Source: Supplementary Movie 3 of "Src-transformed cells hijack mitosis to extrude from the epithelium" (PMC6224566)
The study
The authors switch on the oncogene vSrc in scattered cells of the enveloping layer (EVL), the thin, single-layered outer epithelium of the early zebrafish embryo, and film how these cells behave among normal neighbours.

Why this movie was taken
It is the control, without vSrc, showing the marker in EVL cells around mitosis. Embryos were injected with dUAS:myr-Cherry;Anillin-GFP, and expression was induced with tamoxifen in the EVL only. Expression is mosaic, so not every cell is labelled, and brightness varies. Red is myr-Cherry, a membrane marker; green is Anillin-GFP, a scaffolding protein needed to assemble the cytokinetic ring. Single panel, confocal, living embryo mounted in agarose, filmed from about the tailbud stage (about 10 h after fertilization). Movies in this set were taken over 4 h; the interval between frames and the exact span of this clip are not given. The coloured 'Time' bar carries no numbers. Scale bar 10 µm.

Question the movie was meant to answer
Where is Anillin in EVL cells without the oncogene, and does its location change over time, including around mitosis?

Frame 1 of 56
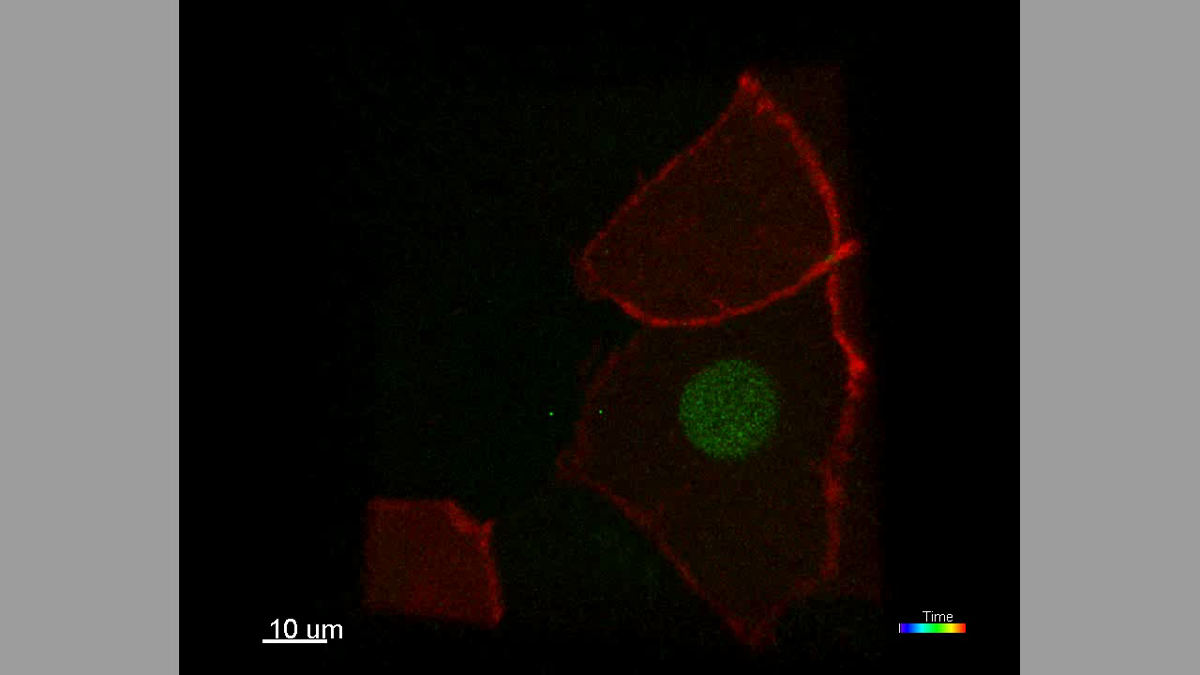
The enveloping layer is a one-cell-thick sheet of flat, polygonal cells that seals the embryo. Tight junctions and adherens junctions join its cells, so a dividing cell must round up and split without opening the barrier. Anillin helps with the splitting: in other animal cells it links RhoA, actin, myosin and septins at the equatorial cortex. Between divisions most of it is imported into the nucleus, away from the cortex, until the nuclear envelope breaks down. The movie tests whether Anillin follows this schedule in EVL cells without vSrc.

At the start, the central cell is in interphase, or at the latest early in prophase. Its Anillin-GFP fills a round nucleus about 15 µm wide with a sharp edge, so the nuclear envelope is probably intact. Little Anillin-GFP is detectable in the cytoplasm or along the junctions, and no ring is present. Myr-Cherry shows the cell still broad and angular, with no sign of mitotic rounding, and pressed against a labelled neighbour along a continuous border. That neighbour has clear membrane label but no visible nuclear Anillin, probably because it expresses too little of the fusion; this need not mean it lacks its own Anillin. The dark areas around them are probably occupied by unlabelled EVL cells, as expected from mosaic expression.

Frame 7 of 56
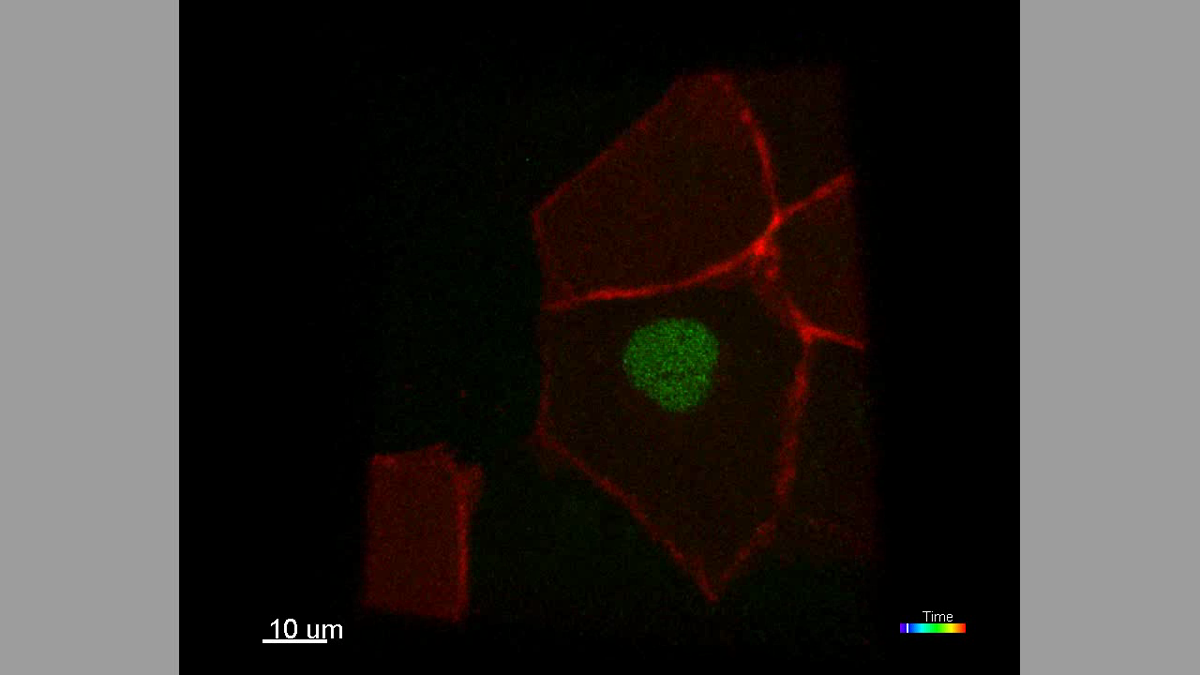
The central cell is still loading or concentrating Anillin in its nucleus, and that nucleus has begun to change shape. Nuclear Anillin-GFP brightens by about 40% above background from frame 1 to frame 7, while the nucleus narrows from about 15 to 14 µm. Shrinkage explains only part of this, and the cell's myr-Cherry changes much less, so the cell is probably accumulating Anillin late in its cycle; in zebrafish retina, Anillin-eGFP is also higher in G2 than in G1 (PMC5249142). The nucleus stays smooth through the first five frames, then becomes mildly indented and lobed in the last two. Its Anillin still ends at a sharp edge, with no measurable rise in the cytoplasm or at the borders, so the nuclear envelope is probably still a working barrier. The lobing could be early prophase, when in other cells microtubule motors dent the envelope around the centrosomes, or simply the sheet squeezing or stretching a flat cell. The cell has not rounded, so this is not yet clear evidence of mitotic entry.

The epithelium itself is moving. The labelled cells drift together, bringing a labelled neighbour's borders into view. In the last step, the rounded corner of the adjoining cell becomes angular and the shared border extends to it, perhaps because tension across the sheet has changed, while contact is kept.

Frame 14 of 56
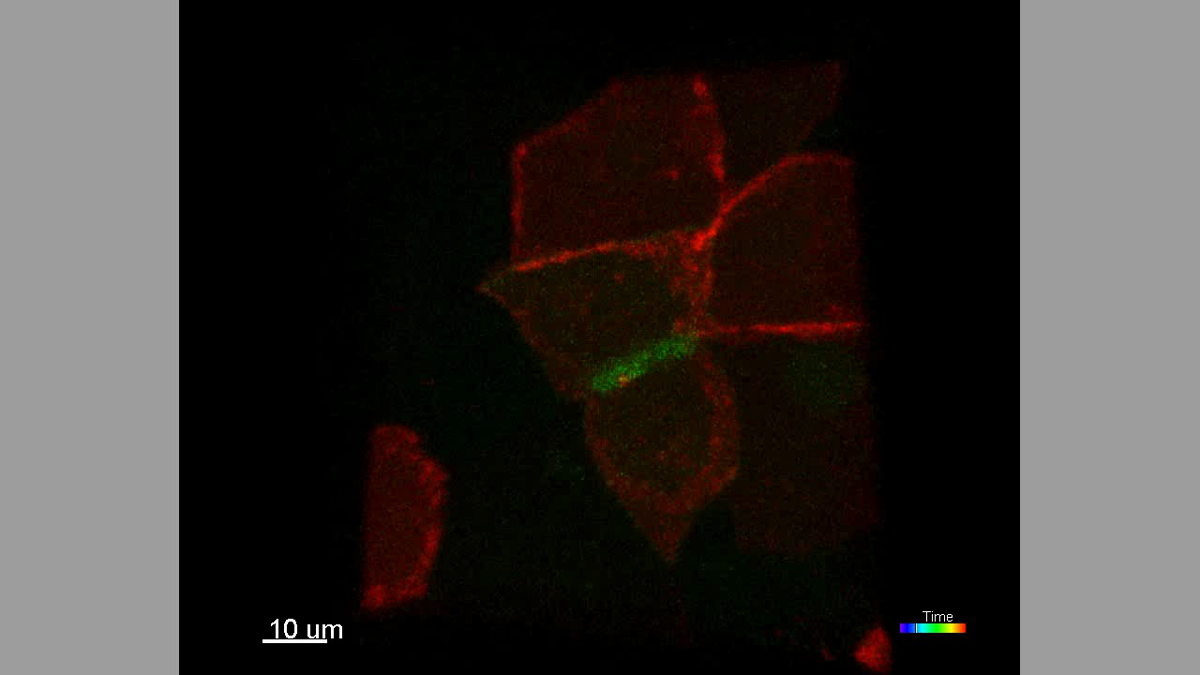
The lobed nucleus now reads as late prophase: the central cell breaks down its nuclear envelope one frame later, and Anillin-GFP spreads from the nucleus through the cytoplasm. Anillin stays mostly diffuse for about five frames, through frame 12, presumably while the spindle assembles and aligns the chromosomes, which are unlabelled here. From about frame 9 a weak extra line of Anillin also follows the cell's border with the upper labelled neighbour. Anillin therefore reaches the general cortex at low level before any ring is seen, though only once it is free of the nucleus.

Anillin then gathers quickly into a faint band across the cell's middle, roughly perpendicular to its long axis. One frame later the band is brighter and the cell is pinched at both ends of it, so cytokinesis is under way. In other animal cells, anaphase spindle signals activate RhoA at the equator, which recruits Anillin to the actomyosin ring; that probably happens here.

The cell's outline shrinks by roughly a fifth between frames 7 and 12, but it keeps its pointed corners and labelled contacts until the furrow forms. It has probably drawn in and thickened without rounding fully, as expected if junctions hold it in the sheet. An adjoining cell retains weak Anillin signal in a nucleus-like patch, consistent with interphase.

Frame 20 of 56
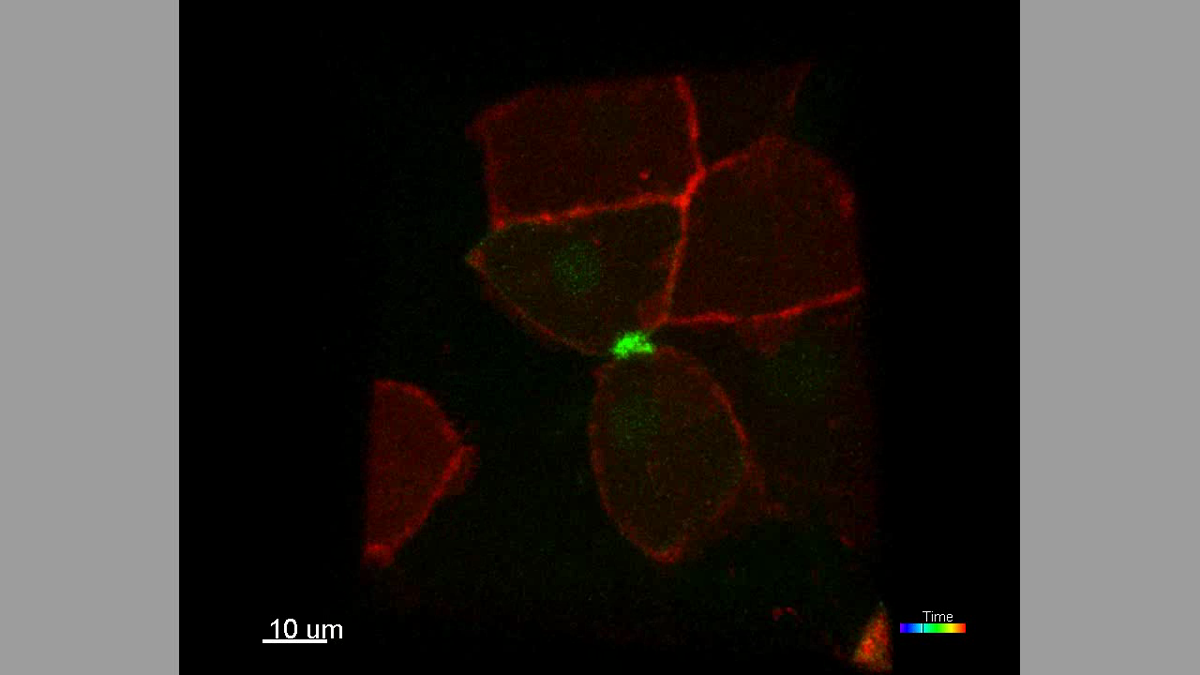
The dividing cell is closing its cytokinetic ring while its two daughters rebuild their nuclei. The Anillin band shortens steadily, from about 14 µm at frame 15 to 5–6 µm at frame 20 at half its peak brightness, and becomes a compact patch on the narrow bridge between them. Its total Anillin hardly changes over these frames, so the brightening mostly reflects the same Anillin packed into a shrinking ring, probably by myosin-driven contraction. The patch saturates the image from about frame 18, so some continued recruitment cannot be excluded.

From about frame 17, before the ring has closed, faint round patches of Anillin-GFP appear in both daughters, and one becomes distinct first in the daughter nearer the labelled neighbours. Nuclear envelopes have probably re-formed and resumed import, so Anillin now occupies two places: the ring and the new nuclei. A weak trace also follows the daughters' cortex, clearest around the upper daughter.

The upper daughter keeps its pointed corner and labelled borders, while the lower one loses its pointed end and becomes oval. Unlabelled neighbours presumably fill the dark clefts beside the bridge, keeping the sheet sealed. Abscission has not been shown.

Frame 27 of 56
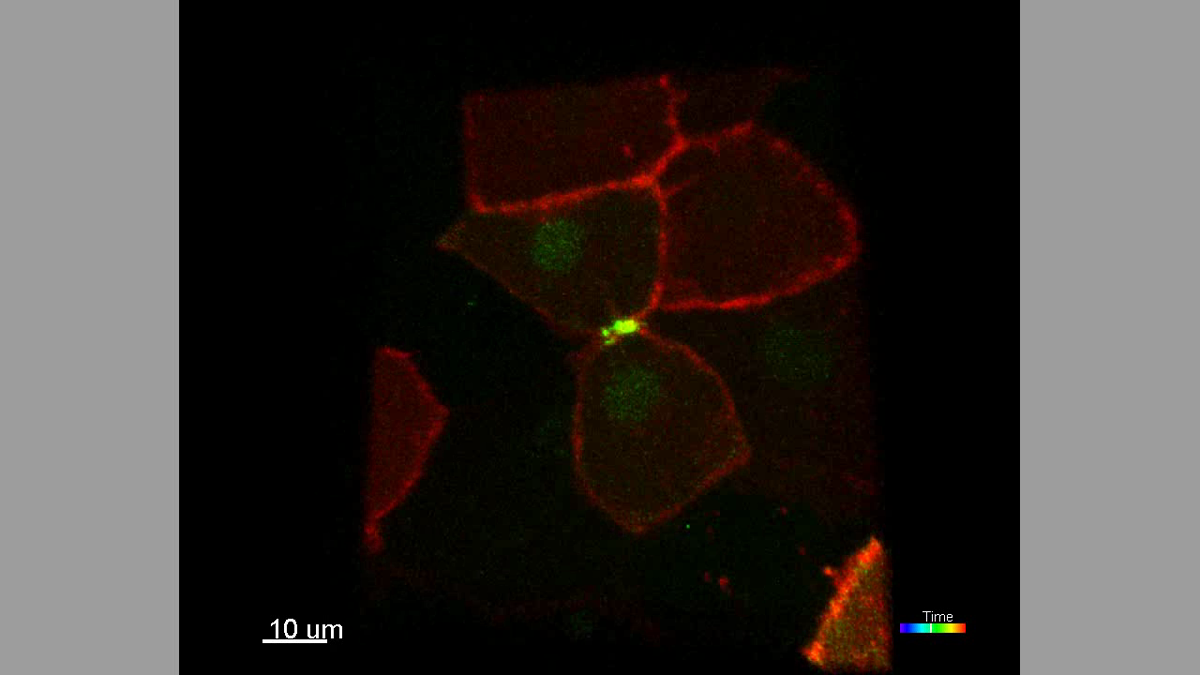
The daughters are moving out of cytokinesis and back toward interphase, and Anillin is shifting with them. Their nuclei brighten by about half above the surrounding cytoplasm while widening only slightly, to 8–9 µm, so re-formed envelopes presumably keep importing Anillin-GFP.

At the bridge, the Anillin patch becomes thinner and more compact. From about frame 24 it overlaps strongly with myr-Cherry, and in the last two frames small pieces extend to one side. The ring has probably closed down around a midbody, with the daughters' membranes packed together there; the pieces could be ring remnants or Anillin at a short new contact. Ring closure is therefore slowing while nuclear recovery continues. In the enveloping layer of younger wild-type embryos, bridges likewise narrow quickly and then hold their length for 15–20 min before abscission (PMC8034978), but abscission is still not shown here.

The lower daughter changes from oval to angular, gaining a distinct side corner as faint membrane extensions there disappear. It is probably being pulled back into polygonal shape as junctional tension returns. A weakly labelled cell with nuclear Anillin lies beside the bridge, supporting the idea that neighbours occupy the cleft.

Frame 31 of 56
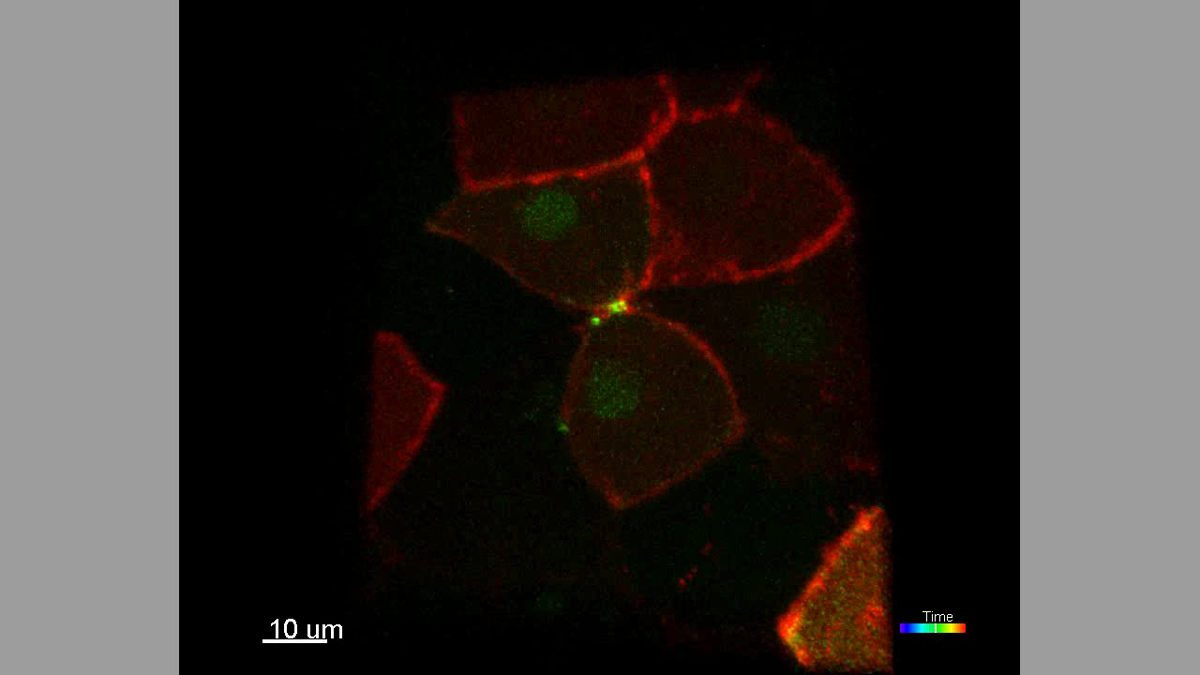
The daughters are dismantling the division machinery while their nuclei continue to recover. At the bridge, Anillin loses about a third of its total signal from frame 27 to frame 31 and shrinks to a smaller main focus, with a separate spot nearly 4 µm to one side and myr-Cherry running between them. The main focus is probably the midbody region and the spot leftover ring material, since a ring still constricting should not break up like this. The lower daughter's nucleus is still gaining Anillin-GFP, consistent with continued import, while the upper daughter's is already steady.

At frame 29, an Anillin spot appears just outside the lower daughter's flank, about 11 µm from the bridge, and by frame 31 it lies about 21 µm away along that border. One of the two small pieces at the bridge vanishes as it appears, so this is probably a shed ring fragment, though its passage was not captured.

The lower daughter's far end sharpens into a corner and the adjoining edge straightens, strengthening the case for restored junctional tension. The daughters still meet only narrowly; whether they have separated cannot be judged.

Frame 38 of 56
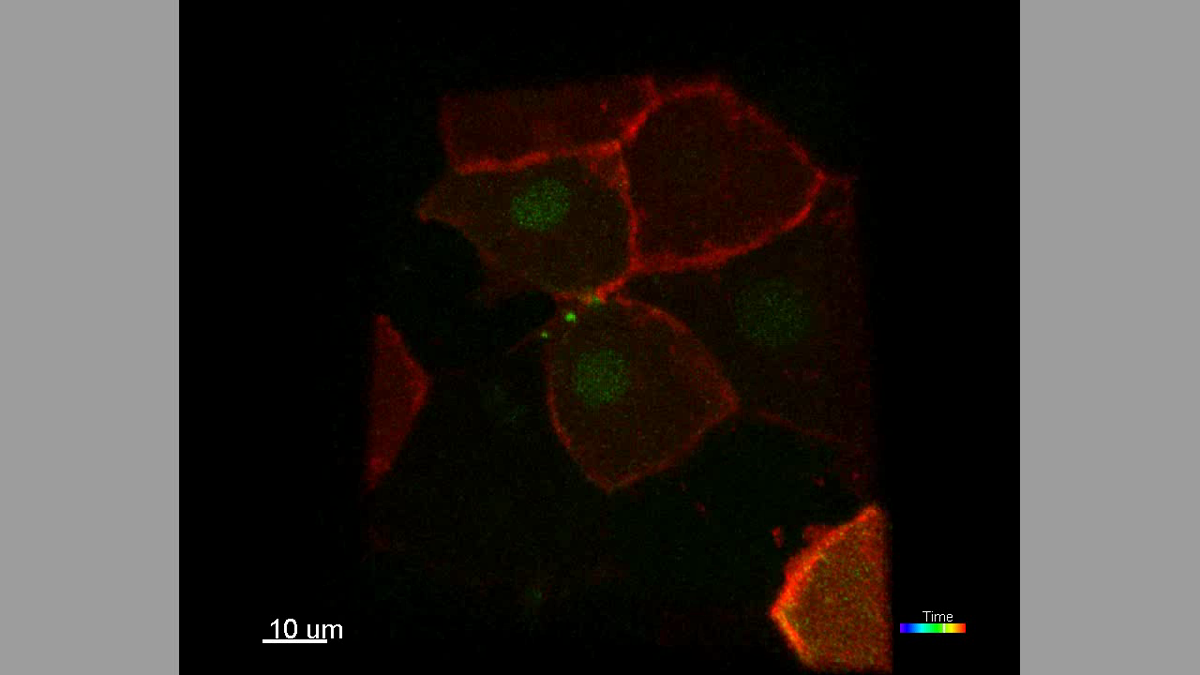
The daughters are now largely in the post-mitotic arrangement, with Anillin held mainly in their nuclei while the division remnant fades. At the bridge, the main Anillin focus dims stepwise to a trace on the myr-Cherry-rich contact. The detached spot outlasts it and is now the brightest Anillin left from this division. Anillin is probably being released or degraded at the bridge, leaving compact ring or midbody remnants, though the focus could also be leaving the optical plane.

The flank spot is gone at frame 32, and in the same frame a spot of similar brightness lies back within about 11 µm of the bridge, then 7–8 µm from frame 33. This is probably the same fragment returning, so remnants can move several micrometres per frame in either direction.

The nuclei change little, suggesting that re-import is near a plateau.

The upper daughter's once-straight edge along the cleft becomes scalloped and lobed, and a fine membrane strand appears beside the outer spot, along the faint border between two weakly labelled neighbours. Neighbours may be pushing in, or the daughters may be remodelling that border. The lower daughter's side corner now meets a faintly labelled neighbour's border, as expected for a three-cell junction. Abscission remains unresolved.

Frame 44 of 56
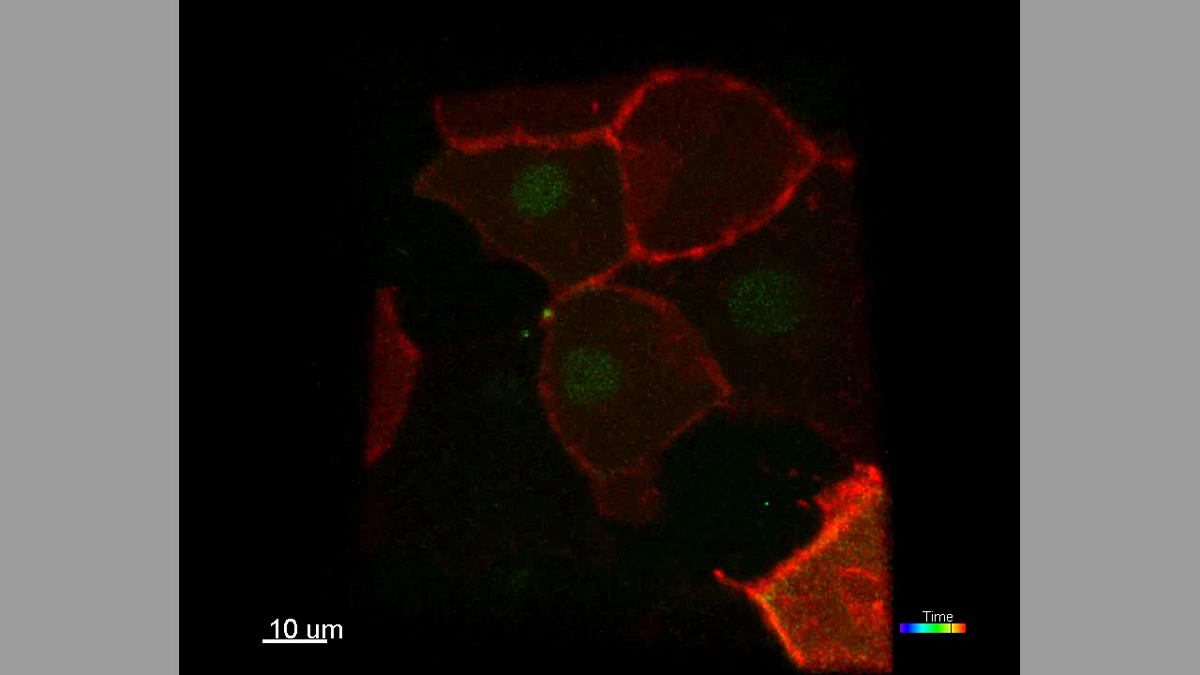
The daughters now appear to be turning their narrow post-mitotic bridge into an ordinary epithelial border. The myr-Cherry contact between them lengthens by about 2 µm, to roughly 10 µm, and straightens by frame 43, and the larger Anillin spot comes to lie at its outer end, where the daughters meet neighbours with little or no label. The original bridge focus fades to a faint trace along the contact. Both outer spots persist, so the ring or midbody remnants are being displaced to the edge of the new contact while the rest disperses. Abscission remains unresolved. The daughters' nuclei hold nearly steady Anillin, supporting the plateau. By contrast, the weakly labelled neighbour's nucleus beside the bridge has slowly brightened since late cytokinesis.

The lower daughter also sends out thin membrane lobes: one appears at frame 39 and retracts, others follow, and by frame 44 a broad lobe extends roughly 6 µm from its far end. Its brighter cell edge remains behind the lobe, so this is probably a basal protrusion reaching under a neighbour. No Anillin enrichment is visible there. Undivided labelled cells also ruffle, so this is not specific to division. The upper daughter's scalloped edge smooths within a few frames, making transient protrusion likelier than invading neighbours.

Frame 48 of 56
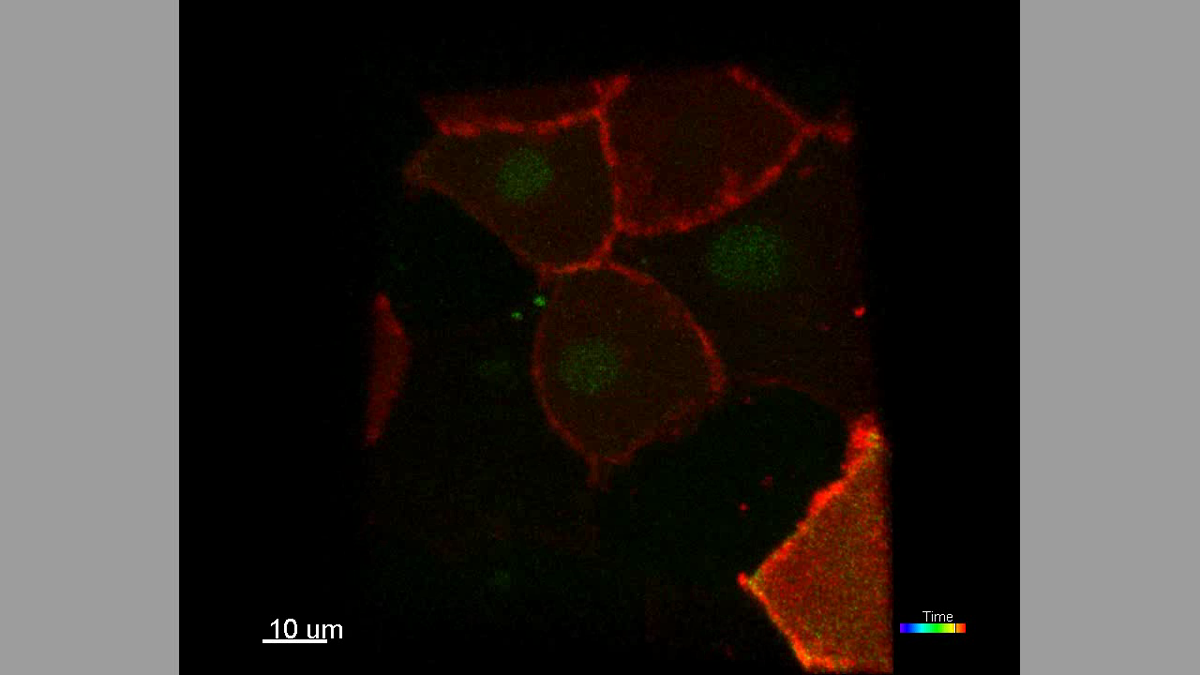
The daughters are settling into interphase, and the last Anillin at the division site is coming away from their membranes. The larger spot overlaps myr-Cherry at the end of the daughters' contact until frame 45. From frame 46 it sits just outside the lower daughter's border, without clear membrane label. The smaller spot lies 3–6 µm from it, on or close to the faint border between two weakly labelled neighbours that ends at this flank. The larger one is probably a ring or midbody remnant that has been shed against or into a neighbour, since other cells can engulf such remnants (PMC7994562). The varying spacing argues against one intact ring.

The daughters' contact persists as a continuous border, supporting junction formation, though abscission itself is still unproven. Faint Anillin remains on it, with a brief brighter point at frame 47. Anillin stays mainly nuclear, but both nuclei begin to dim, by about a fifth, while the daughters' myr-Cherry does not.

The lower daughter shrinks its broad lobe to a narrow spike in one frame and withdraws it by the next, then makes smaller ones, leaving a thin strand by frame 48. The bright undivided cell also loses its side spike and much of its ruffle. Such quick reversals fit exploratory protrusions rather than migration, and none shows clear Anillin enrichment.

